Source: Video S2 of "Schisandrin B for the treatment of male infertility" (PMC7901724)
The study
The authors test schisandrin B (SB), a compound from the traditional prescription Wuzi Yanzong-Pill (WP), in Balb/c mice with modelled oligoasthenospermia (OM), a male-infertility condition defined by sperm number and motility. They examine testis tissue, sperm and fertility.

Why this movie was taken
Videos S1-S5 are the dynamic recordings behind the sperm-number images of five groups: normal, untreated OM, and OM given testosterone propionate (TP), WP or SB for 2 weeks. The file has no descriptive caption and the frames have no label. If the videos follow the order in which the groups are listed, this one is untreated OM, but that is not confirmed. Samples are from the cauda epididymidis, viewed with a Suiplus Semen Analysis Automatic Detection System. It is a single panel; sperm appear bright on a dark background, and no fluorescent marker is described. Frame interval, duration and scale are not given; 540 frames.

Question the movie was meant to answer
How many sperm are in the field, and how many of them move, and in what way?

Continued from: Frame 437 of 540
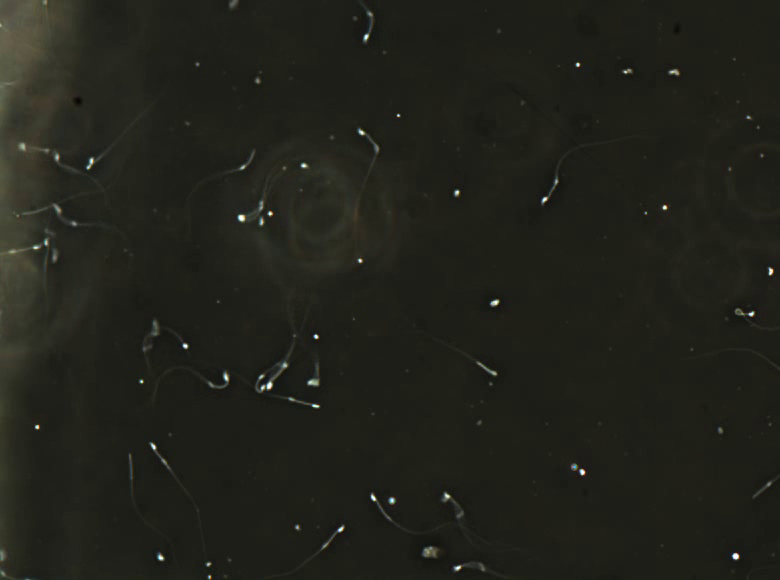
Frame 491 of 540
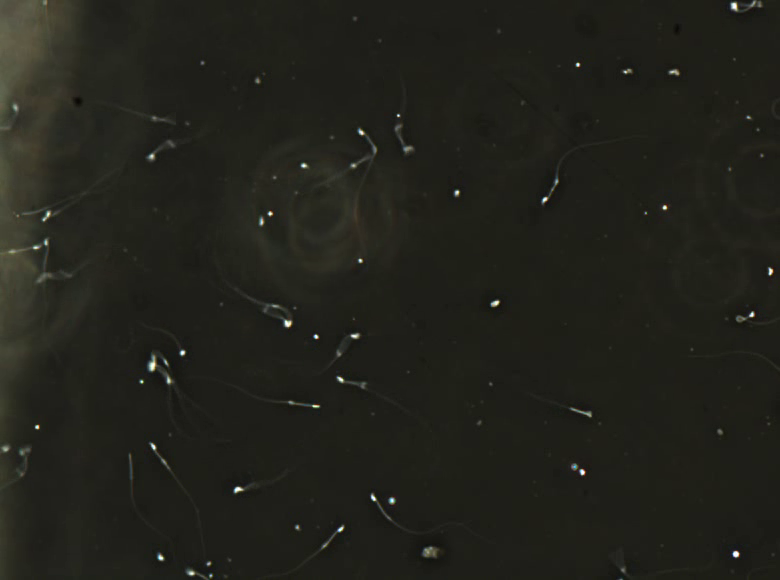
The bound trio keeps swimming as one unit without the cell that pulled away. It turns from head-down-left through left to head-up, about a third of a loop in 54 frames, in its usual sense and near its earlier slow pace of roughly 150 to 160 frames per loop. One midpiece stays hooked around the joined heads, so losing the follower neither freed the group nor removed its turning bias. The departed sperm crosses the tethered cell and swims off alone, turning from down to left, which confirms separation.

The bead-fronted circler completes a full loop, returning to down-right in about 54 frames. Its lasting beat asymmetry has persisted over many loops.

The bound pair swims down from the upper centre, turning from down-left through down to right-down with both heads together. It turns the opposite way to the trio, so each group keeps its own sense. One free sperm curves from up to left and another from left to down-right.

A swimmer touches the trio's heads at about frames 443-449 and passes on without joining, so binding stays selective. Another runs into the sharply bent cell's midpiece, which does not move, consistent with a stuck front end.

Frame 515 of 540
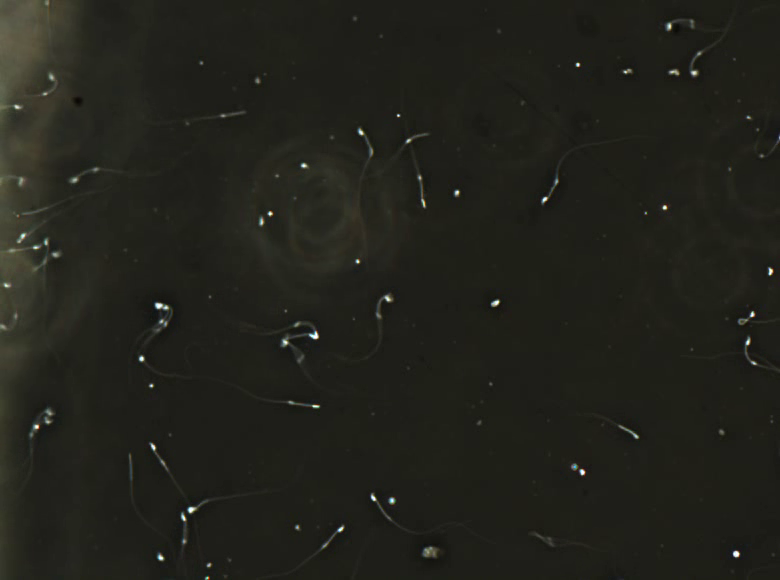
The bound trio still swims as one unit, moving head-first by about two midpiece lengths. It tilts from up-left to slightly up-right, in its usual turning sense, with three midpieces drawn together behind the heads.

The bead-fronted circler passes close beside and then behind them, turning from down through left to up-left, nearly half a loop as expected from its pace. It touches their tails without joining, and its turn does not stop. Its beat asymmetry therefore survives repeated contact.

The hooked cell near the tethered sperm is the second bound group: two midpieces arch side by side behind one bright head region, facing right. It advances little, and a single sperm now presses across it, so its slow progress may be partly obstruction.

The swimmer that ran into the sharply bent cell's midpiece crosses it and emerges to the right; the bent cell stays still. Toward the lower left, two swimmers bring their heads together at an immotile cell's tail, too recently to call adhesion. Straight progressive swimmers continue and newcomers enter.

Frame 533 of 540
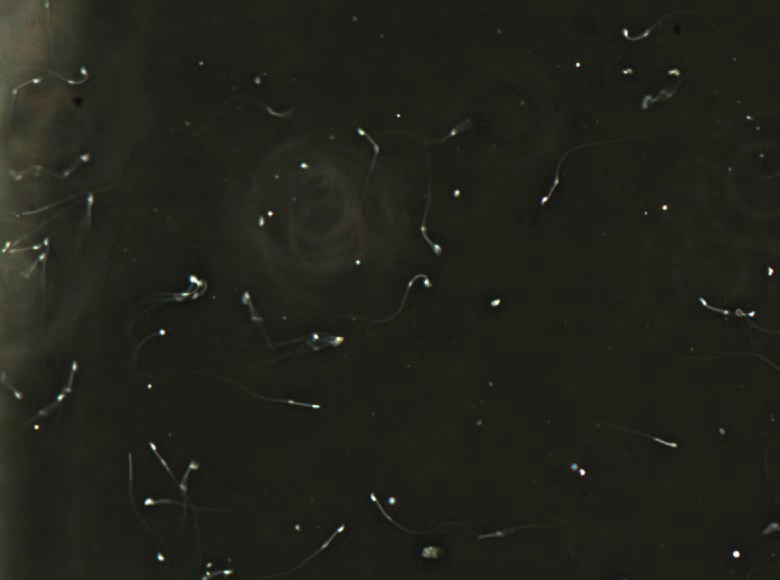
The bound trio continues to swim as one unit, heads joined and one midpiece still hooked around them. It advances roughly a midpiece length and turns from up-right toward the right, in the usual sense and near its earlier slow pace.

The bead-fronted circler, just behind and below them, turns from up-left through up to the right in its usual sense. For a time its bead lies near the trio's tails, but it follows its own curved path and its own thin tail trails behind it. The asymmetric beat is therefore unchanged.

The two sperm that met at the lower-left immotile tail cross and part, one heading left and the other up, so that contact was a collision too. At the tethered sperm, the bound pair progresses slightly and still faces right, while the single sperm that had pressed against it leaves up-left; that contact did not bind either.

Free swimmers still progress in different directions, and the tethered and sharply bent cells stay put. Most of the sperm remain motile.

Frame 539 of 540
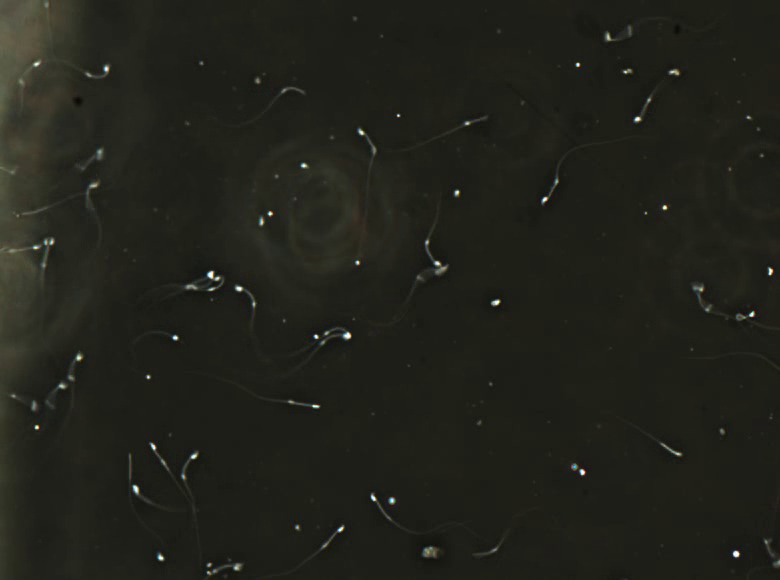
The bound trio keeps swimming as one unit, advancing about half a midpiece length to the right with heads joined and one midpiece still hooked around them. The bound pair near the tethered sperm shows its two midpieces arching side by side, meeting at one bright head region and trailing separate tails. Two head-bound groups therefore outlast many collisions. The bead-fronted circler turns just past right, behind the trio, so its circling continues to the end.

Near the centre, a downward swimmer and a hooked sperm swimming toward it bring their heads together around frame 537 and stay in contact, too briefly to call binding. At lower left, the two sperm that parted continue left and up. The rod-fronted, apparently headless cell is still gliding toward the lower right.

The recording ends with about 40 sperm in the field: most motile and many progressive, with about 11 holding still. Without a time scale or a confirmed group label, that cannot be read as disease or treatment.

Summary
Mouse cauda epididymal sperm swim by ATP-driven dynein sliding of axonemal microtubules, which sends bends along the flagellum. Here, most cells were motile throughout, with no obvious overall loss of motility. Many progressed along straight or gently curved paths. About 11 rigid, bent or detached-looking cells held their place; neighbours pushed some of them passively, as expected of inactive axonemes. One was swung about 80 degrees around its fixed head (frames 139-273) by a bound pair of sperm. A bead-fronted flagellum left of centre circled clockwise from the first frame to the last, about ten loops of 47 to 60 frames. Head-bound groups swam as units: a pair present at frame 1 that became a trio at about frames 99-126, a second pair that formed at an immotile sperm's head by about frame 40 and left it at 88, and a third group, apparently of three, that crossed the lower right (about frames 300-370). The first two stayed bound to the end. Other sperm collided with the trio and left, including one that kept company for about 50 frames (376-424).

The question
The movie largely answers this. By eye, 33 to 41 sperm occupied the field in four counted frames (1, 205, 365, 539), counting detached-looking tails but not tailless specks; swimmers cross the borders, so this is not a fixed population. About 11 hold still and the rest, roughly 70 percent, move. The movers include straight or gently curving swimmers, a circler, strongly hooking cells and bound groups turning in either sense. Speeds and motility grades cannot be assigned without time and length scales, nor concentration without chamber depth and dilution. This field shows less moving-sperm signal than any of the other four videos (about 0.9 percent of the area, against 2 to 14), which fits the low count expected of untreated oligoasthenospermia. But the groups are unlabelled, image formats differ and each is one field, so this does not establish a disease or treatment effect.

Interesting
1. Selective head-to-head binding. About eight sperm belonged to groups, while most contacts ended. The trio turned clockwise, about 150 to 160 frames per loop, and the pair counterclockwise, so the glass does not bias all alike. Head-attached groups are known in house mouse sperm (PMC1764683, PMC4354980), so this need not be pathological; antibodies or altered head surfaces are alternatives. I am confident of the binding, not its cause. Test by counting groups in every treatment arm, with lectin and immunoglobulin staining and mild dissociation.

2. Motile flagella that seem to lack normal fronts. The circler has a small round bead and no visible midpiece; a second cell has a midpiece-like rod and no visible head (about frames 150-539). They may be broken or headless sperm. In one mouse mutant, headless sperm also lack the mitochondrial sheath (PMC11736427). Steady circling could reflect beat asymmetry without rolling (PMC4354980). I am confident of the circling and moderately of the missing parts. Test with DNA and mitochondrial stains and high-speed flagellar tracing.

3. An immotile sperm bent sharply at a bright bead, probably a retained cytoplasmic droplet (frames 1-539). In other mouse work, such bends go with retained droplets, low osmolality favours them in normal sperm, and detergent demembranation straightens mutant bent sperm (PMC9941515). Handling damage is another possibility. I am sure of the bend, unsure of the cause. Test by counting such cells in every group, varying osmolality and demembranating them.

